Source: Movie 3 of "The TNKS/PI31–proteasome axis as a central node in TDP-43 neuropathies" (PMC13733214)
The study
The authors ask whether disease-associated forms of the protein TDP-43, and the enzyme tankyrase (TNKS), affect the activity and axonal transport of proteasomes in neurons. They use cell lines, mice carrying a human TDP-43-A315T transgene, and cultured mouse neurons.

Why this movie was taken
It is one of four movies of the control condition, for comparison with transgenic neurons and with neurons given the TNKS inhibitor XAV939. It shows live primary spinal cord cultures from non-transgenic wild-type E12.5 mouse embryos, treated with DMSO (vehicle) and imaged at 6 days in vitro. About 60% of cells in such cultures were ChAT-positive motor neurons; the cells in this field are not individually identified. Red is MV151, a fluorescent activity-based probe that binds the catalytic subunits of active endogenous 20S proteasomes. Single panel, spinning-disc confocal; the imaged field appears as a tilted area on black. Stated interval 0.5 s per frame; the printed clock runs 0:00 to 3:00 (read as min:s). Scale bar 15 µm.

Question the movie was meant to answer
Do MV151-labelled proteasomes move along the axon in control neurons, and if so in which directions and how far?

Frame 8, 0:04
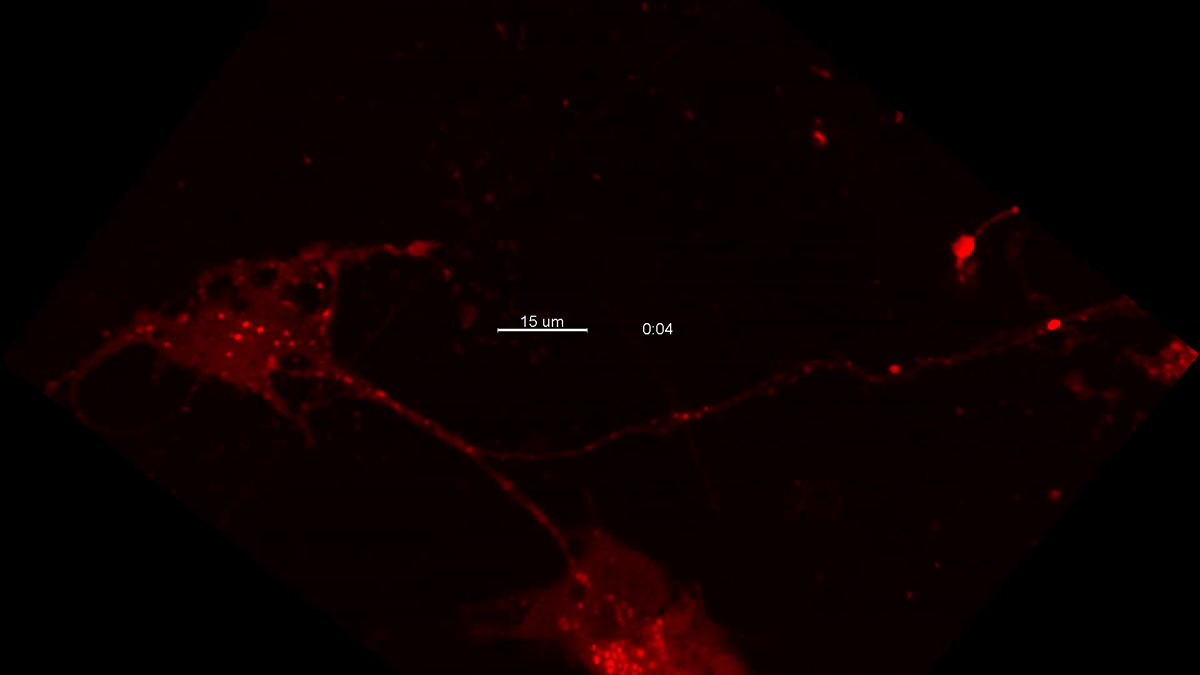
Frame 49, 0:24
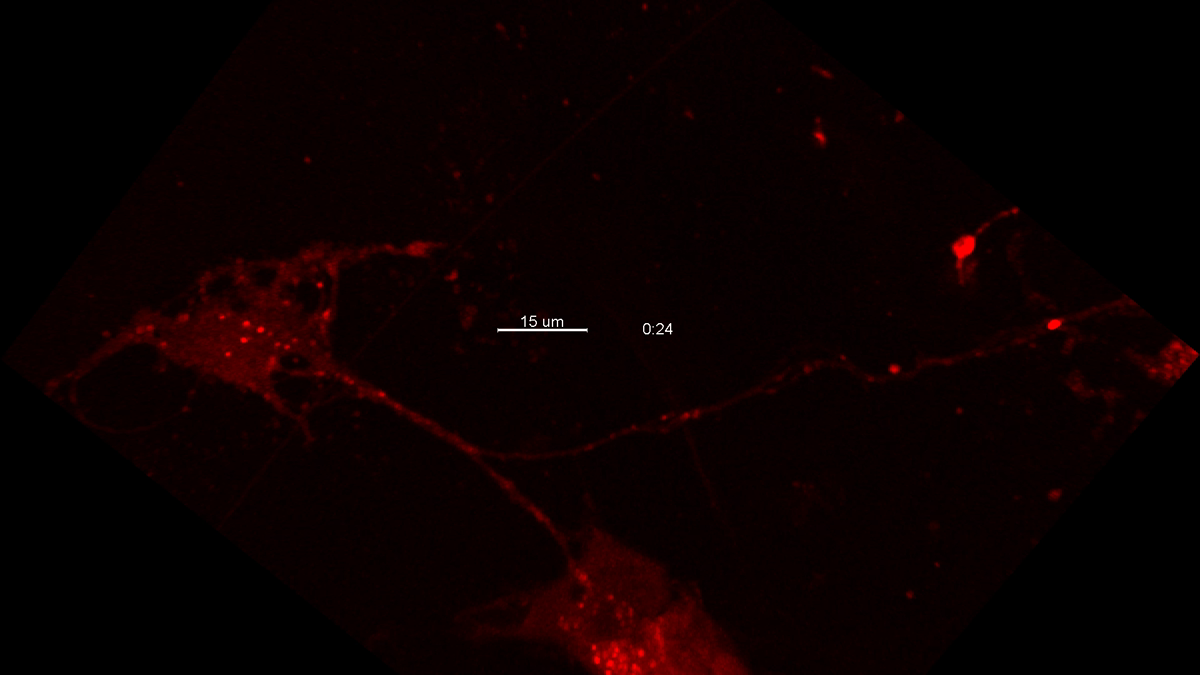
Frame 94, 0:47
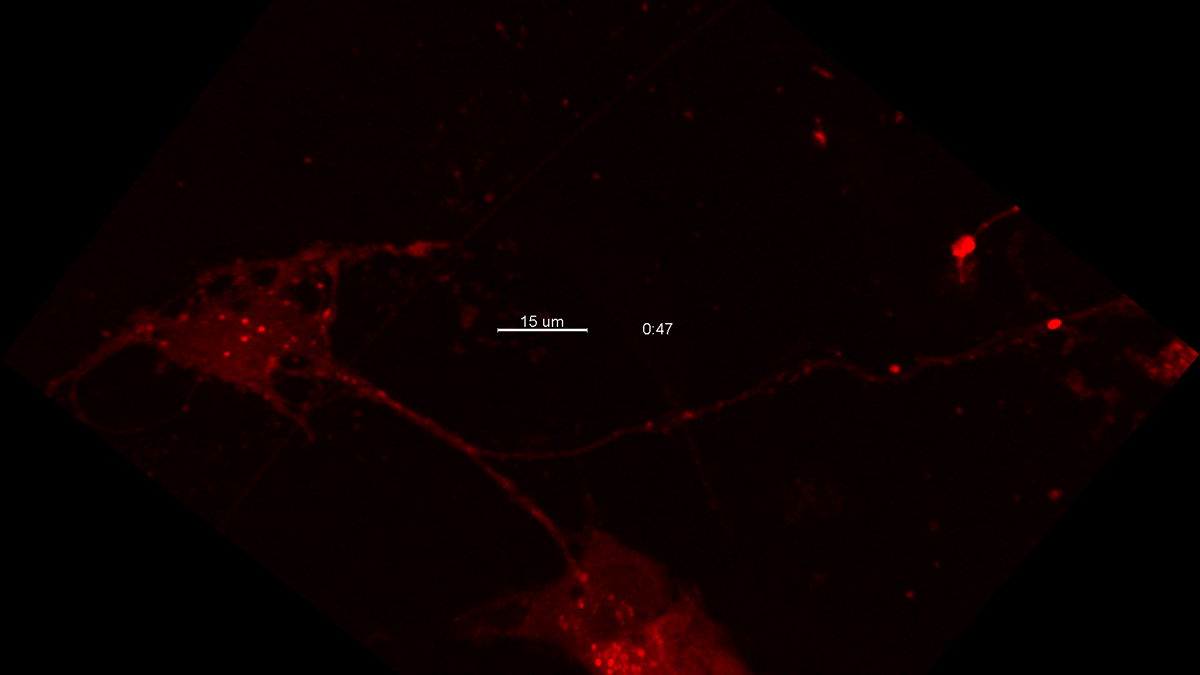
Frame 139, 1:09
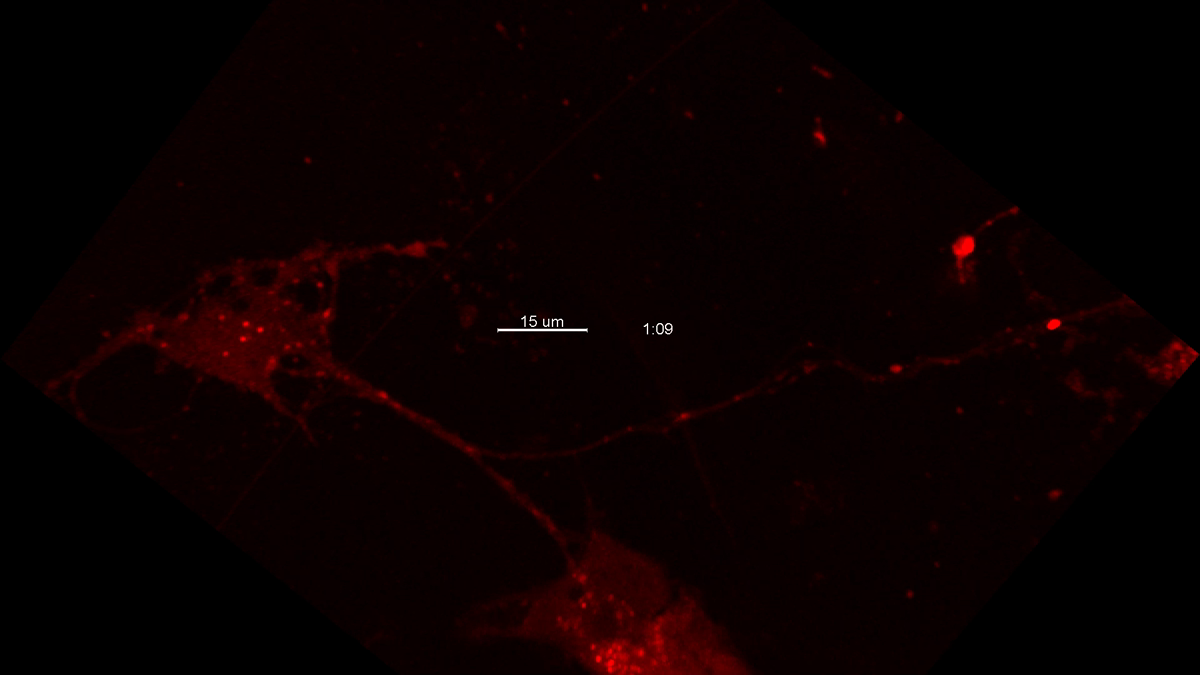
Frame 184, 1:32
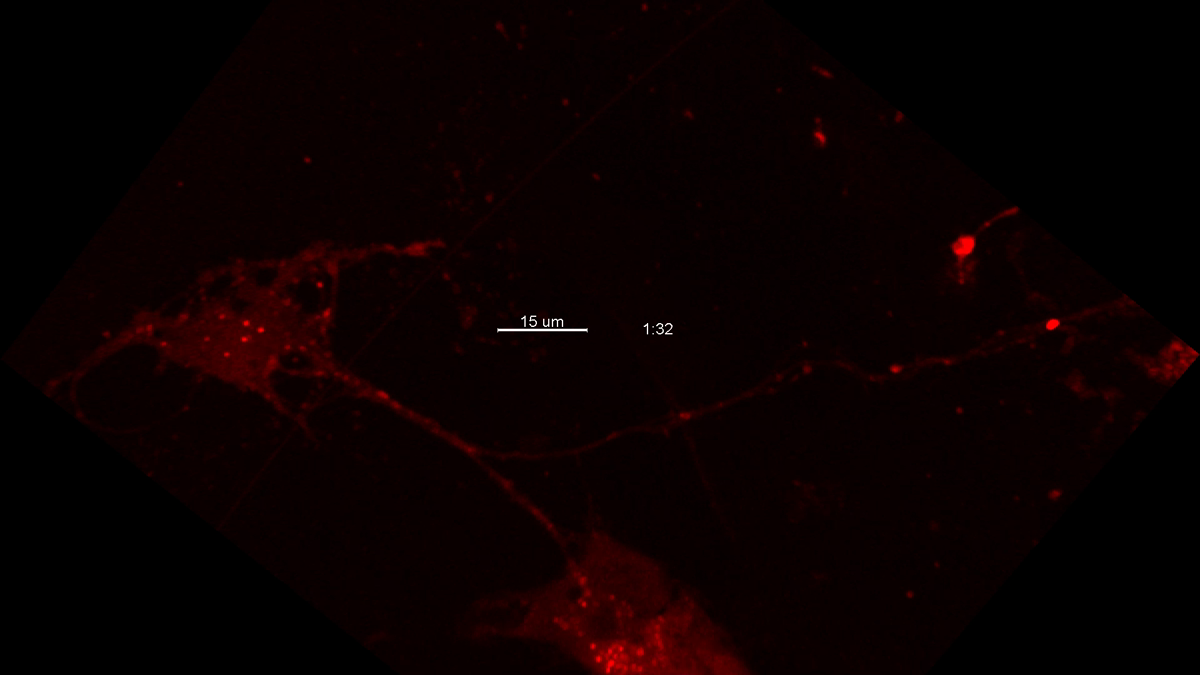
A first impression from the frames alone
Travelling puncta repeatedly stop against puncta that are already parked. Tracked notes: one traveller ends against the outer bright distal punctum by 0:24, one beside a stationary thick-neurite punctum at about 1:06, one at the midway cluster at about 1:09, one against a stationary punctum far out at about 1:18, and one overlapping a fainter punctum at about 1:20. Inference: parked proteasome puncta may mark real capture sites (synapse, mitochondrion, ER contact, microtubule end), or may themselves bind arriving carriers. A counterexample is seen: one particle passes a stationary punctum by 2:29, so they are not simple roadblocks. Ends against a neighbour are also easier to notice than stops in empty neurite.

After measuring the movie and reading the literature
Moving proteasome spots sometimes stop beside parked ones
In one normal mouse neuron culture, 3 of 15 stops by travelling proteasome spots fell within a micrometre of a spot already parked there, about what chance predicts (2.1), and four movies pooled show only a weak excess (13 of 45 against 7.9) that depends on the thresholds used.

The meetings are real; the meaning attached to them is not established. The needed test, stop positions against chance, did not support capture in this movie, and tests of cause cannot be run because there are no markers.

Kymographs show all 5 listed meetings in a movie without drift. One punctum joins the parked spot on the thick neurite, another enters the midway cluster, another settles on a faint punctum far out, and one disappears against the saturated outer spot, where stopping and passing behind cannot be told apart. The fifth needs correction: its 'fainter punctum' is itself wandering, and the pair part after about 15 s.

Two sequels were not in the finding. The thick-neurite visitor leaves after about 70 s and pauses by the next parked punctum; and the midway cluster breaks up near 2:22, sending bright material one way and faint the other.

Is stopping beside a parked spot special? The process carries 29 stationary peaks in about 142 um, so neighbours are close everywhere. I traced clear travellers, counted runs ending in at least 8 s of pause, took parked puncta from frames before arrival, and drew chance positions from each traveller's own path. Here 3 of 15 stops fell within 1 um against 2.1 expected, and 4 against 2.3 at 1.25 um. Capture of half the stops would very probably have been detected, a 30% effect less surely. For pauses over 15 s, 4 of 9 against 1.8 (p=0.064) leans towards the finding, with little power.

Pooling with three other wild-type DMSO movies speaks partly against my reading: 13 of 45 within 1 um against 7.9 (p=0.037), 16 against 9.8 at 1.25 um (p=0.014). But the excess weakens at 1.75 um (p=0.11) and with shorter pauses (p=0.22), and only 1 of the 3 other movies stands out alone. Parked puncta were passed 59 times and ended a run 16 times. At most, I infer a weak preference. Tracing was by hand, unblinded and uncorrected for multiple thresholds. Different travellers did not share stop sites beyond chance.

The paper scores moving versus stationary, speed, displacement and direction; I found nothing on where particles stop, though its main figure images were unavailable and most supplement pages unopened. Stationary cargo impeding moving cargo is already described for organelles, and pausing above chance at synapses is measured for neuropeptide organelles. What is left is examples in another cargo. As a finding it is ordinary.

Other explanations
1. Strong capture or docking at parked puncta (about 0.05). For: visitors rest >=20-70 s beside three persistent puncta; main-movie long pauses lean this way (4 of 9 v 1.8, p=0.064). Against: 3 of 15 v 2.1 overall; 59 passes v 16 ends; the thick-neurite visitor leaves again.
2. Weak crowding or shared pause sites (about 0.3). For: pooled excess about 1.6x within 1-1.25 um; Movie 1. Against: depends on distance and pause length; not significant in the main movie, Movie 2 or Movie 4; stop sites are not reused by different travellers beyond chance (5 pairs v 3.6, p=0.30). Mechanism untested.
3. Overlapping neurites: the long process is visibly double in parts, so some contacts may be between neighbouring strands. Not resolved; could create or dilute contacts.
4. Optical merging: the saturated ~15-px outer punctum hides whatever enters it. Puncta leave its inner side at frames ~0 and ~97, so passage through is plausible (inference).

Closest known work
Nearest opened: PMC6823667, review of axonal crowding: stationary cargos can impede any moving cargo that meets them and build up stalled cargo (citing Sood 2018); mitochondria slow or stall other organelles (citing Che 2016). Same: moving cargo meeting stationary cargo. Differs: organelles, not MV151 puncta.
PMC9718525 (opened): NPY organelles pause 50% more often than chance within 0.5 um of synapses, 9% more in a wider zone. Same: stop location tested against chance. Differs: synapse marker, in vivo, other cargo.
PMC10645962 (opened): cargos jam at cytoskeletal intersections and move in tandem; whole-cell imaging, not axonal proteasomes.
PMC4695265 (Che 2016, 'Cargos slow down when crossing stationary organelles'): not available, known by title and citation only. Sood 2018 not found by search.
Left as new: only the cargo (active-proteasome puncta), and only as examples, since enrichment is not established.

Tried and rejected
First null excluded a traveller's own signal from observed stops but not from random positions, biasing against enrichment (it gave p up to 0.999): discarded. The next wrongly removed the parked neighbour of the thick-neurite event; it gave pooled 11 of 44 v 7.1, p=0.081. Fixed in checks. Varied peak prominence (5, 10, 20), distance (0.7-2 um) and minimum pause (4, 8, 15 s). Longer dwell beside parked puncta: no sign (median 16.5 v 17.5 s; a check, before the fix, pauses censored). Reuse of stop sites by different travellers: no excess. Limits: hand-placed waypoints, not blind; overlapping thresholds, no multiple-test correction; one process per movie; stops within a movie are not independent.

